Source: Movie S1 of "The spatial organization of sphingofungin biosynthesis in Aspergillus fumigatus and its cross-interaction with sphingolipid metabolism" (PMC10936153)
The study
Sphingofungins are toxins that inhibit serine palmitoyl transferase (SPT), the enzyme of the first step in sphingolipid synthesis. The authors tag the fungus's sphingofungin enzymes with fluorescent proteins and ask where in the cell each one sits relative to SPT.

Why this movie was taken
It follows one enzyme, the P450 monooxygenase SphH, over time in live hyphae. SphH-GFP is green. LcbA-DsRed, an SPT subunit used to label the endoplasmic reticulum (ER) and ER-derived vesicles, is magenta; overlap looks pale or white. One panel, spinning disc confocal. Hyphae were grown overnight at 37 °C and filmed at room temperature. The methods give two to three hours for such experiments, but no frame interval is stated and no clock is seen in the first and last frames. Many video frames are repeats. Scale bar 10 µm. Text, arrows and boxes were added by the authors; opening labels mark the perinuclear ER and the growth tips.

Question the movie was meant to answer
Where are SphH and LcbA in the hypha, and do the labelled structures change position or relation to each other over time?

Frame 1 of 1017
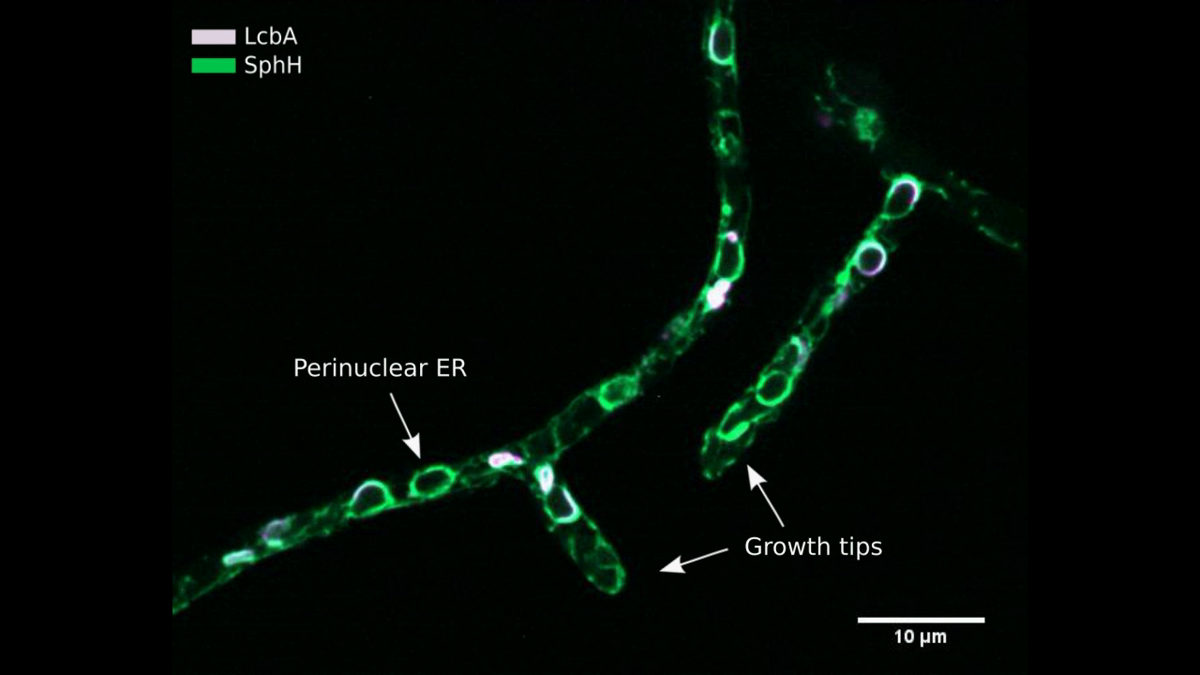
These *Aspergillus fumigatus* hyphae, tubular cells with many nuclei that grow at their tips, make a toxin against an enzyme they need themselves. SPT, reported here by its LcbA subunit, normally works in the ER membrane, joining serine to palmitoyl-CoA to start sphingolipid synthesis. Fungal P450s such as SphH are typically anchored in the same membrane, with the catalytic domain facing the cytosol, so toxin synthesis and its target could be close neighbours. The movie asks whether they share membranes, and whether that arrangement lasts.

At the start, SphH marks a continuous-looking ER: closed rings about 3 µm across, which are nuclear envelopes by the authors' label (the nuclei are unstained), joined by fine strands beneath the hyphal surface that reach both tips. LcbA is patchier. It shares several envelopes with SphH, often as an arc on one side, while other rings, including the labelled one and those nearest the right-hand tip, carry almost only SphH. LcbA is also concentrated in compact bodies beside nuclei and near the branch base, where SphH seems to overlap it, though saturation limits that judgement. These may be ER-derived vesicles or dense ER; clustering of tetrameric DsRed could contribute. Tip growth and movement cannot be judged from one frame.

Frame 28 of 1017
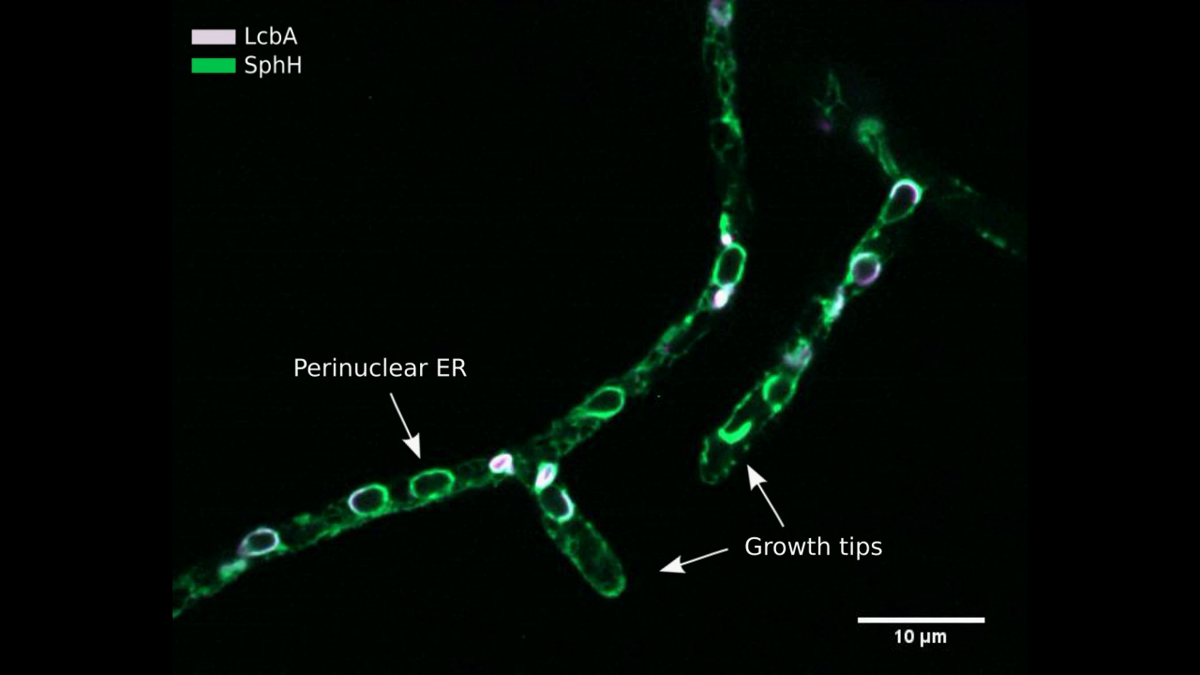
The ER keeps remodelling while its larger landmarks mostly hold their places. Between nuclei, SphH-labelled strands rearrange from one sampled moment to the next, as expected for tubules and sheets being pulled along the cytoskeleton and fusing, though some strands may simply pass in and out of the optical section. Nuclei move less and more gradually: the uppermost one travels about 2 µm along its hypha, away from the branch, carrying its LcbA-rich envelope, probably by motor-driven transport or cytoplasmic flow.

LcbA does not even out among envelopes. The labelled ring stays almost SphH-only and its neighbour stays LcbA-rich, so uneven SPT labelling persists at least this long. The large LcbA bodies remain beside the bend nucleus and branch base. A smaller one moves off the bend nucleus and returns, looking mostly LcbA when separated and mixed when back, which could be changing membrane contact or a slight delay between channels. Neither tip clearly advances.

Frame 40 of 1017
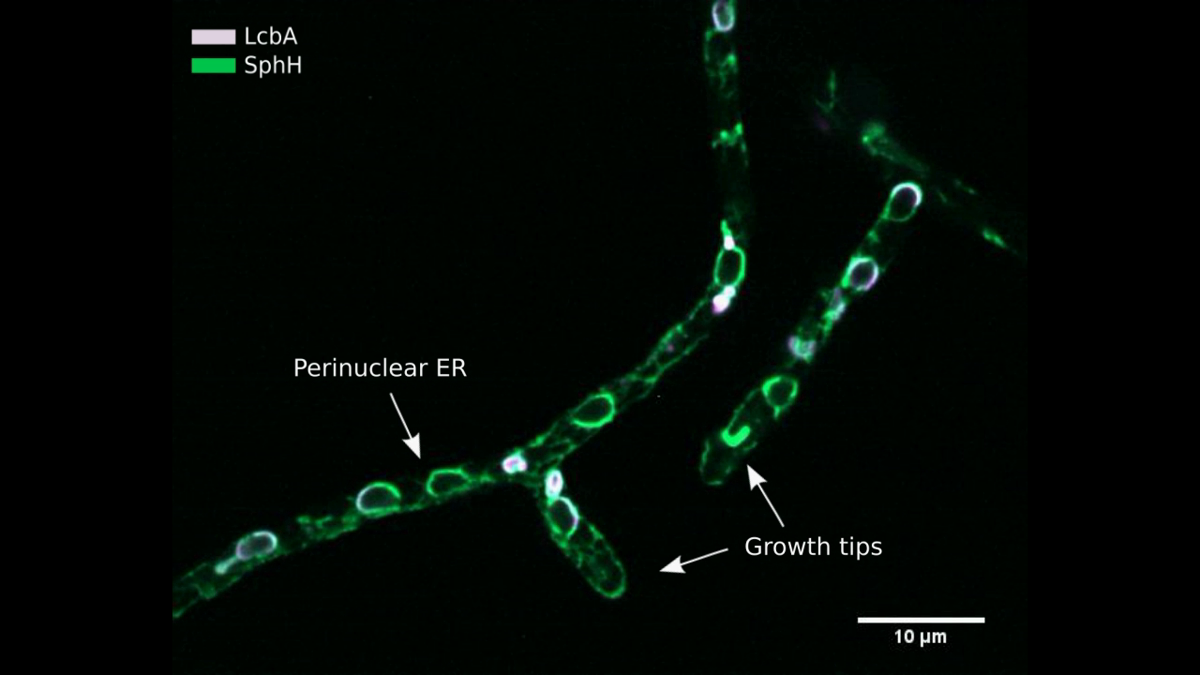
Nuclei and their ER now shift toward the branch from both arms of its parent hypha, but not all together. The far-arm nucleus moves most, nearly 2 µm; the labelled nucleus and its LcbA-rich neighbour each move about 1 µm or less, and the branch nucleus edges toward its tip. The outermost nucleus instead goes about 1 µm away from the branch. Bulk flow alone would not easily explain this, since the bend nucleus and its LcbA bodies hardly move and neither tip clearly advances; local pulling by microtubule motors is more likely. Envelope shape supports this: the far-arm envelope tapers toward the junction during the move, then rounds up.

Membrane identity travels with position. The labelled envelope remains SphH-dominated, the branch nucleus keeps its LcbA arc, and the two LcbA-rich bodies at the junction shift about 1 µm with neighbouring nuclei, suggesting tethering or shared transport. In the other hypha, the dense SphH crescent behind the tip becomes more hooked but gains no obvious LcbA.

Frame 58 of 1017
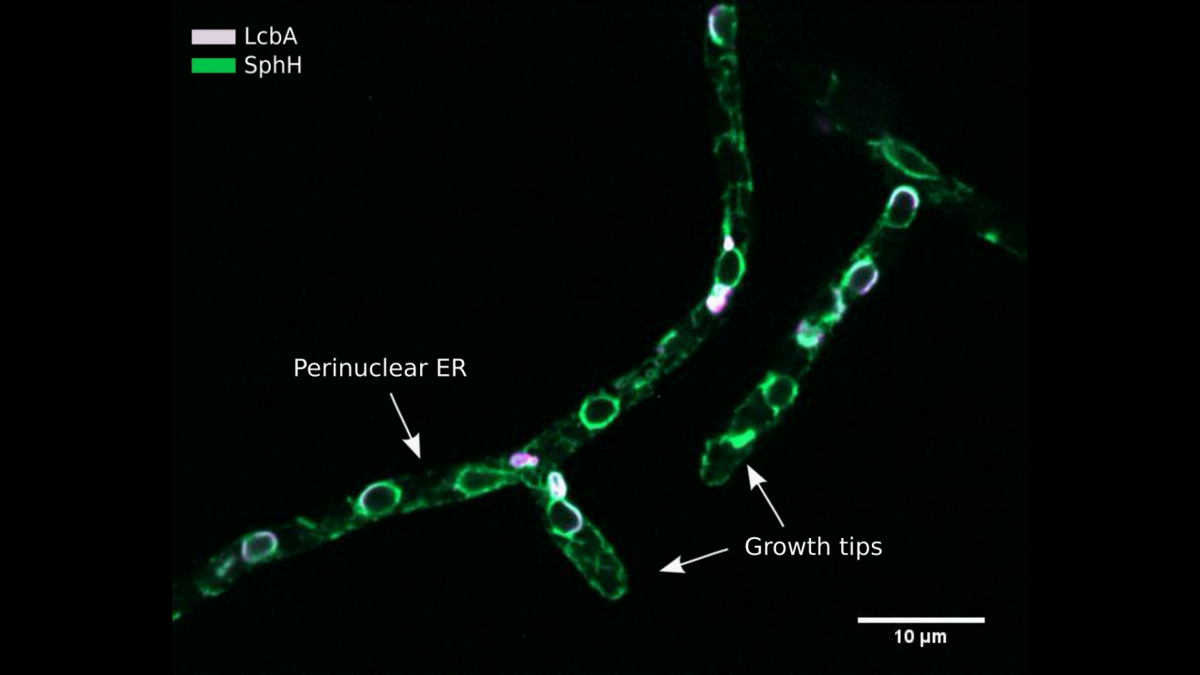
The labelled nucleus is now being carried toward the branch on its own. It travels nearly 3 µm, mostly in the middle of the interval, while its LcbA-rich neighbour stays in place and the gap between them widens. Its SphH envelope stretches and tapers toward the junction, leading into strands there, as expected if microtubule motors pull on the leading side. Bulk flow would probably have moved the neighbour too. The LcbA bodies at the junction shift less than 1 µm, which weakens my suggestion that they are tethered to the moving nuclei.

The envelope remains SphH-dominated even as it nears these bodies, so proximity has not visibly brought LcbA into it. The body on the parent-hypha side elongates and looks less SphH-rich, through separating membranes or a focus change. Behind the other hypha's tip, the dense SphH crescent straightens into a bar without obvious LcbA, suggesting a flexible ER sheet or stack. Neither tip clearly advances.

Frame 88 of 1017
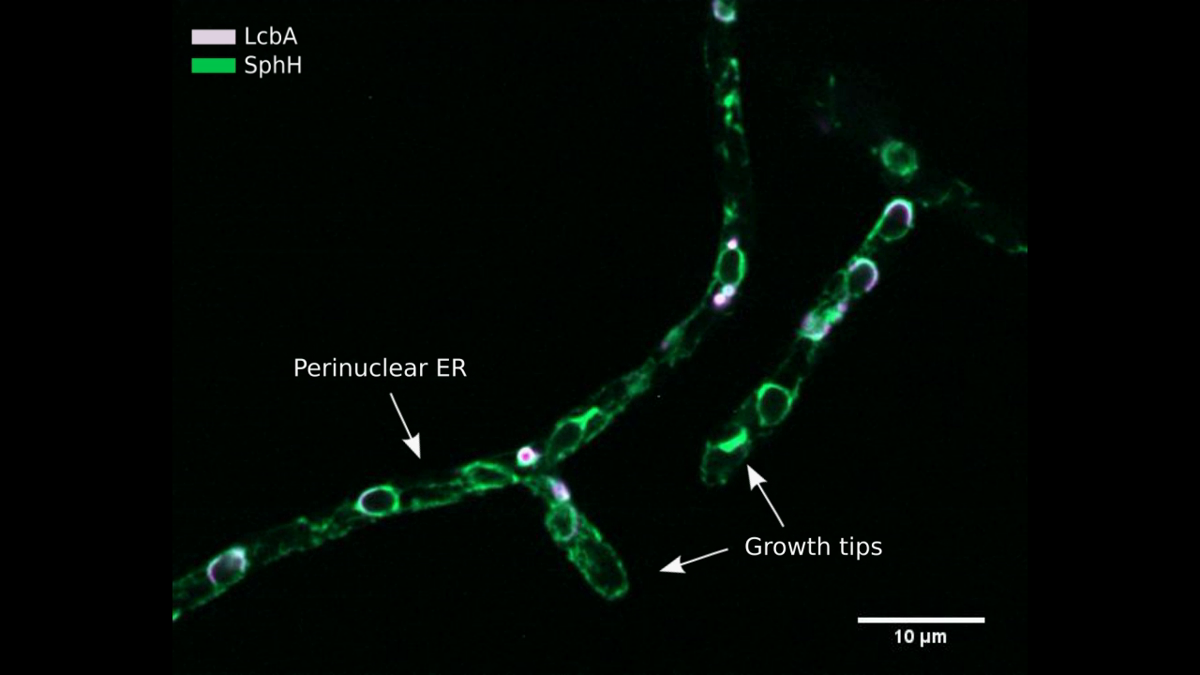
Nuclei keep moving independently along the parent hypha. The outermost one beyond the labelled nucleus moves about 3 µm away from the branch, then stops, and the far-arm nucleus moves about as far toward the branch, slowing as it goes. The two nuclei between them barely shift, so simple bulk flow again fits poorly. The far-arm envelope elongates and gains a bright SphH fold on its trailing side, probably ER attachments dragging behind, so taper alone cannot show where the pulling force acts. Each travelling envelope keeps its LcbA level: high on the outermost nucleus, hardly any on the far-arm one.

The junction body on the parent hypha contracts from an elongated shape to a sphere with an LcbA-rich centre and a paler, mixed rim. SphH-bearing membrane may wrap it, although it is too small to resolve this securely. The branch nucleus's LcbA arc fades only at the end, alongside its neighbouring body, which suggests focus rather than SPT loss. Neither tip clearly advances.

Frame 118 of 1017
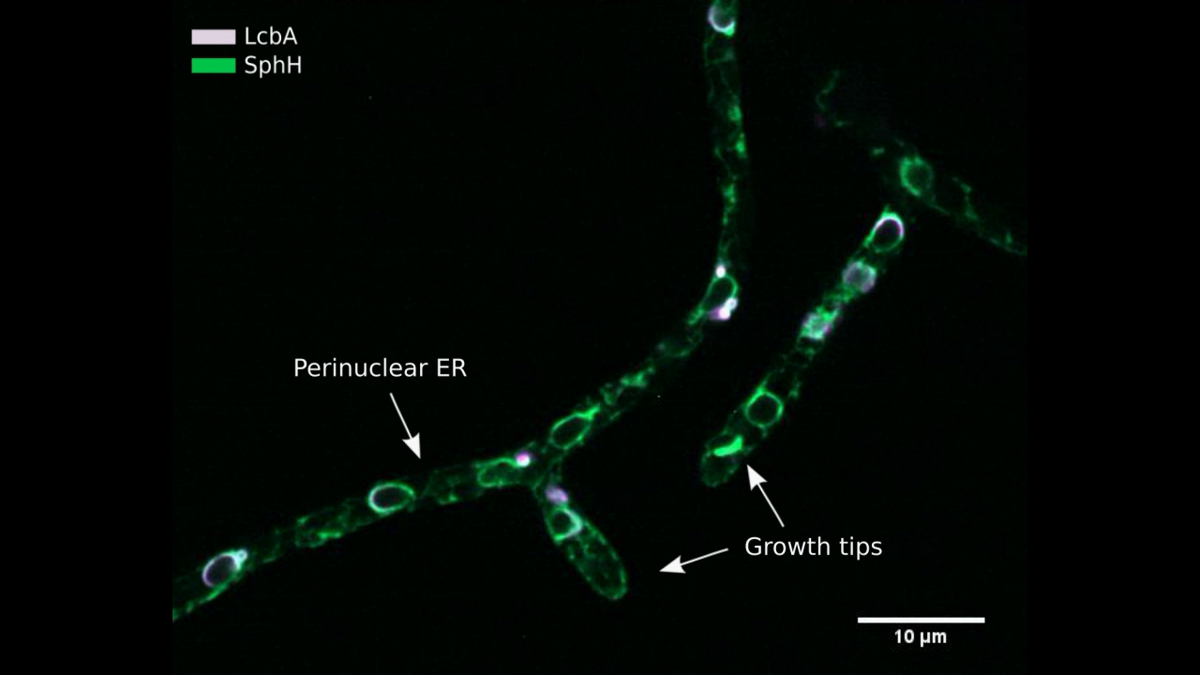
The bend nucleus, which had been nearly stationary, now travels about 2 µm toward the branch, mostly in the second half of the interval. The small LcbA body on its trailing pole follows almost step for step, whereas the pair on its leading side moves only about 1 µm as the nucleus closes on it. This fits a physical attachment between the trailing body and nuclear envelope, probably through ER membrane; shared transport remains possible. Despite contact at both poles, the envelope stays SphH-dominated, so LcbA does not visibly spread into it.

The branch nucleus's LcbA arc fades further, then returns, supporting a focus change over SPT loss. Similarly, an arc-bearing envelope in the neighbouring hypha becomes a mixed SphH–LcbA disc, as expected when the optical section grazes its surface. That hypha's rearmost nucleus moves nearly 2 µm tipward, more than those ahead of it. The far-arm nucleus has stopped, yet its envelope keeps a short bright SphH fold on the trailing side, so the fold may be a standing ER attachment more than a sign of drag. Neither tip clearly advances.

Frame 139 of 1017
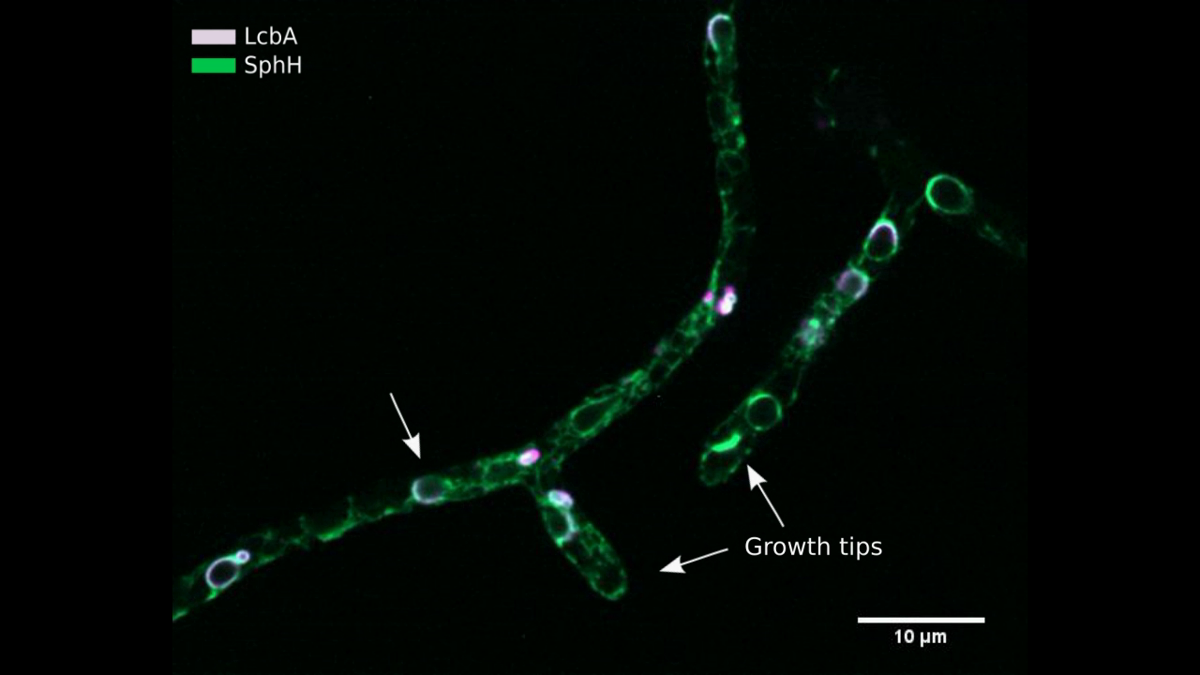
The LcbA-rich neighbour of the labelled nucleus now joins the movement toward the branch, covering about 3 µm, almost all of it in the second half of the interval. It roughly follows the path the labelled nucleus took earlier, perhaps along the same microtubules. Its envelope stays polarised, with LcbA mostly on the trailing side and SphH on the leading side, so transport has not visibly mixed the two. The far-arm nucleus stretches and moves about 1.5 µm away from the branch, reversing its earlier direction, which again argues for local pulling.

At the bend, the envelope between the LcbA bodies narrows and is lost from view; the nucleus has either slipped past or left focus. The trailing body ends up beside the leading pair, so any attachment to the nucleus may be temporary, which weakens my tethering reading. The branch-base body becomes an oval with a pale, mixed rim against the branch envelope, supporting SphH-bearing membrane around at least some LcbA bodies. Neither tip clearly advances.

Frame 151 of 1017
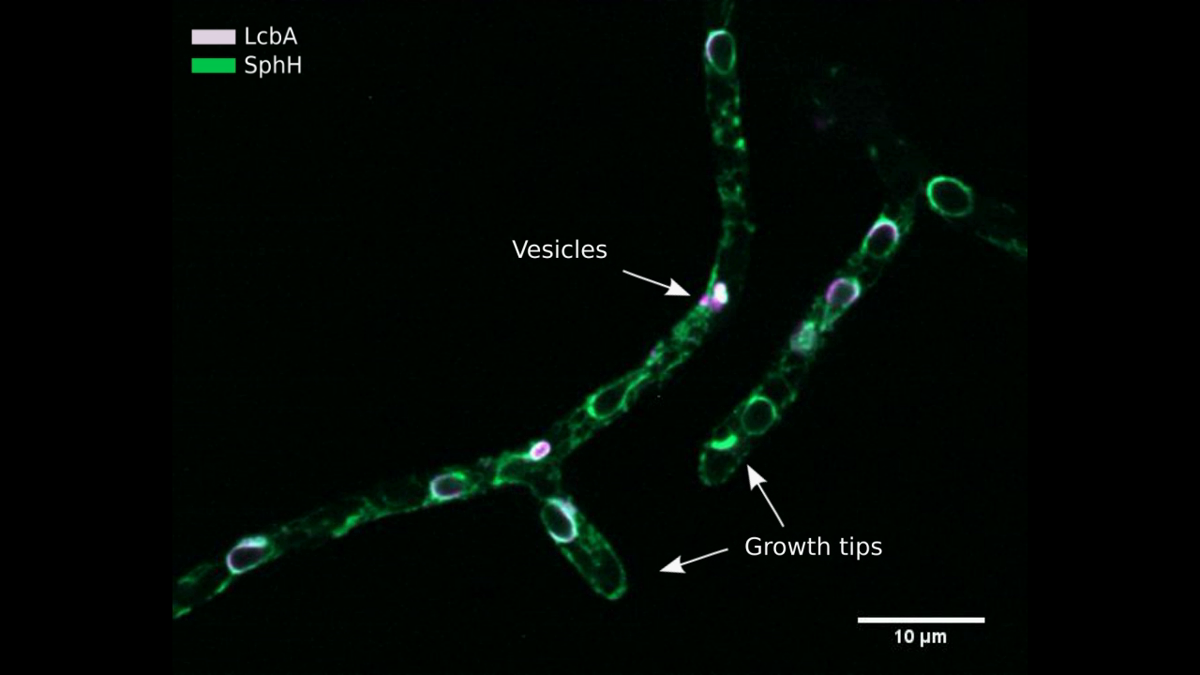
Nuclei along the lower parent hypha now move in the same direction. The outermost nucleus and the LcbA-rich neighbour travel about 2 and 1.5 µm toward the branch, while the far-arm nucleus goes about 2 µm away from it, toward the bend. This shared direction leaves more room for local cytoplasmic flow than I allowed earlier. Flow cannot explain everything, since the uppermost nucleus advances nearly 2 µm the opposite way and the bend bodies, now labelled vesicles, rearrange but stay clustered. The far-arm envelope tapers on its leading side into SphH strands, consistent with local pulling.

Two LcbA bodies stop being distinct from nuclear envelopes: the one beside the outermost nucleus elongates into a bright cap, and the branch-base body disappears beside an LcbA-bright arc. They may be docking with or joining the envelope, but overlap or focus could look the same. The junction body shows a clearer pale, mixed rim around an LcbA-rich centre. The branch tip does not clearly advance.

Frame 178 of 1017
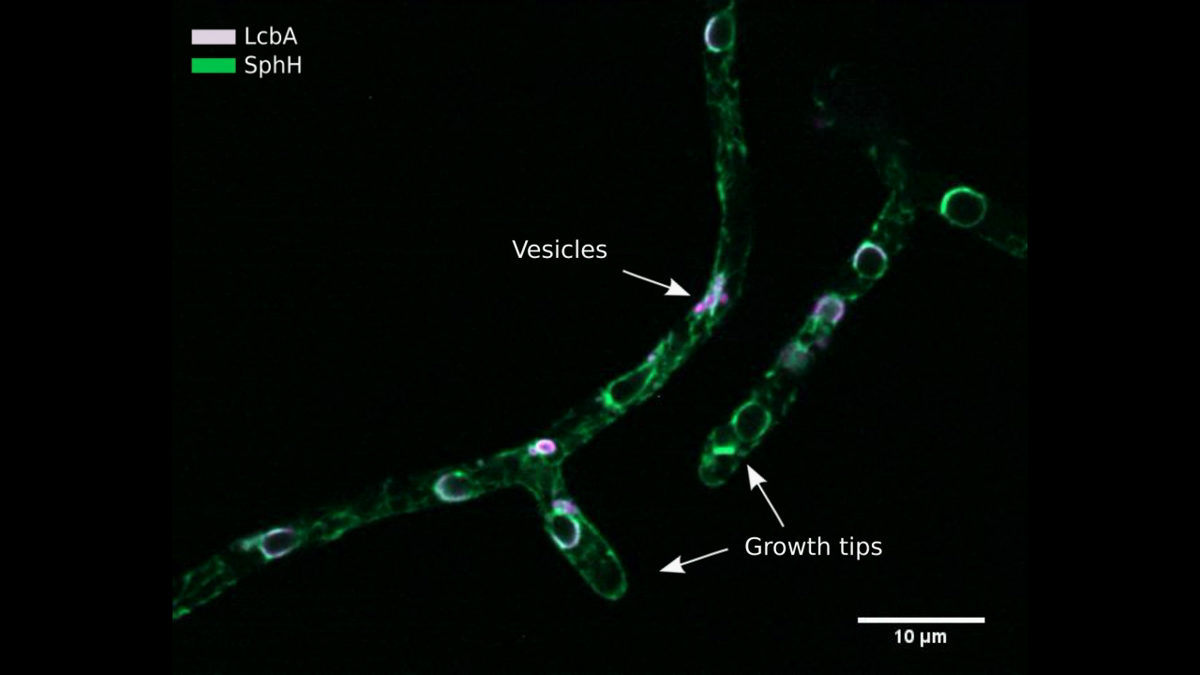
Nuclei in the neighbouring hypha now all shift toward its tip, but in sequence. The rearmost of that row covers about 2 µm, mostly early in the interval, while the nucleus nearest the tip moves less than 1 µm, and only late. Staggered starts suggest separate motor-driven transport more than one bulk flow, and the tip does not clearly advance. In the parent hypha the outermost and far-arm nuclei continue in their earlier directions, by nearly 3 µm and about 1 µm, while the LcbA-rich neighbour between them stops. The outermost envelope's bright cap becomes a short trailing tail of mixed signal, probably attached ER.

At the branch base, the LcbA body that had vanished is distinct again beside the envelope, so my suggestion that it had joined is weakened. The bend cluster spreads into several LcbA-rich bodies, with a mixed one that shows a SphH-bearing rim and finally stretches into streaks. The bodies stay clustered, so SphH association differs even between neighbours. The dense SphH bar bends, tilts and shortens without obvious LcbA, as a reorienting ER sheet might.

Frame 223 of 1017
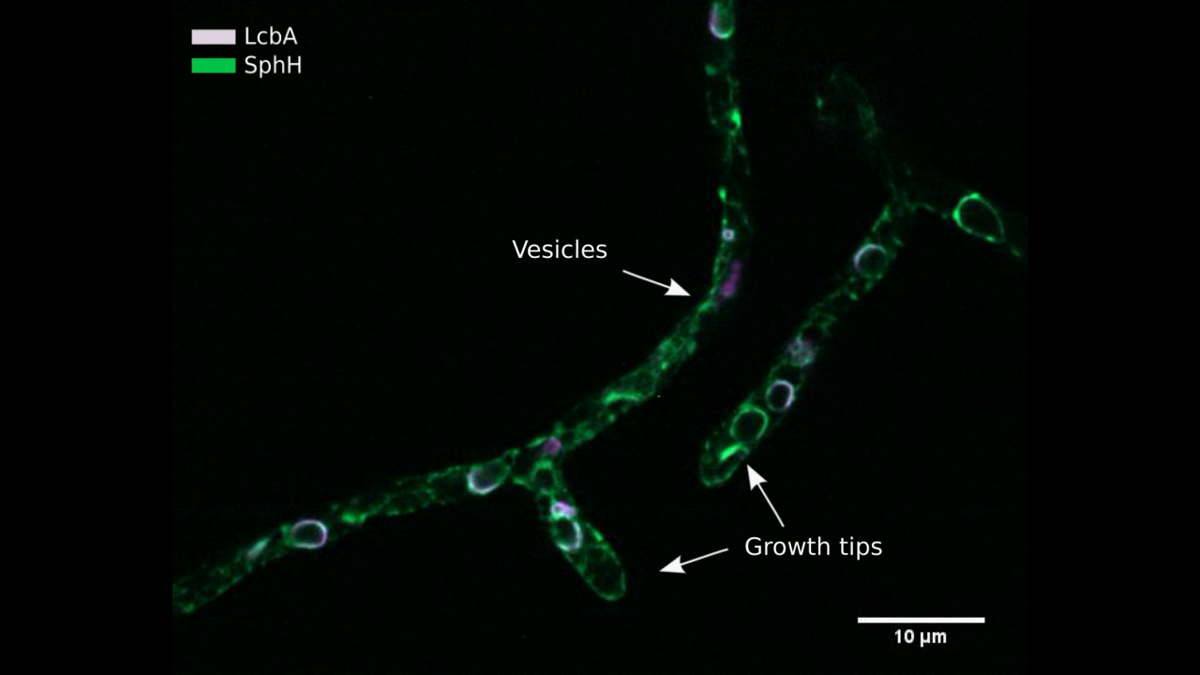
The bend vesicles now separate into two kinds. Most of the cluster shifts 1–2 µm away from the branch in a mid-interval step, leaving a patch of nearly pure LcbA. A smaller body settles about 4 µm beyond their old site, resolving into a hollow ring where LcbA and SphH overlap. This is the clearest sign yet that both can share one vesicle's membrane, although a tight SphH wrapping could look the same. The bodies therefore do not stay clustered, as I implied earlier.

Nuclei still move independently. The outermost jumps about 2.5 µm toward the branch early, leaving its mixed tail behind, so that ER attachment has probably broken or thinned. Its neighbour follows more gradually. Two nuclei in the other hypha advance 3–4 µm, then stop behind an almost stationary front nucleus. The leading mover's mixed disc becomes a ring with an LcbA arc, supporting my grazing-section explanation. A small SphH-only ring appears at the branch entrance, possibly the originally labelled nucleus or an ER loop. Neither tip clearly advances.

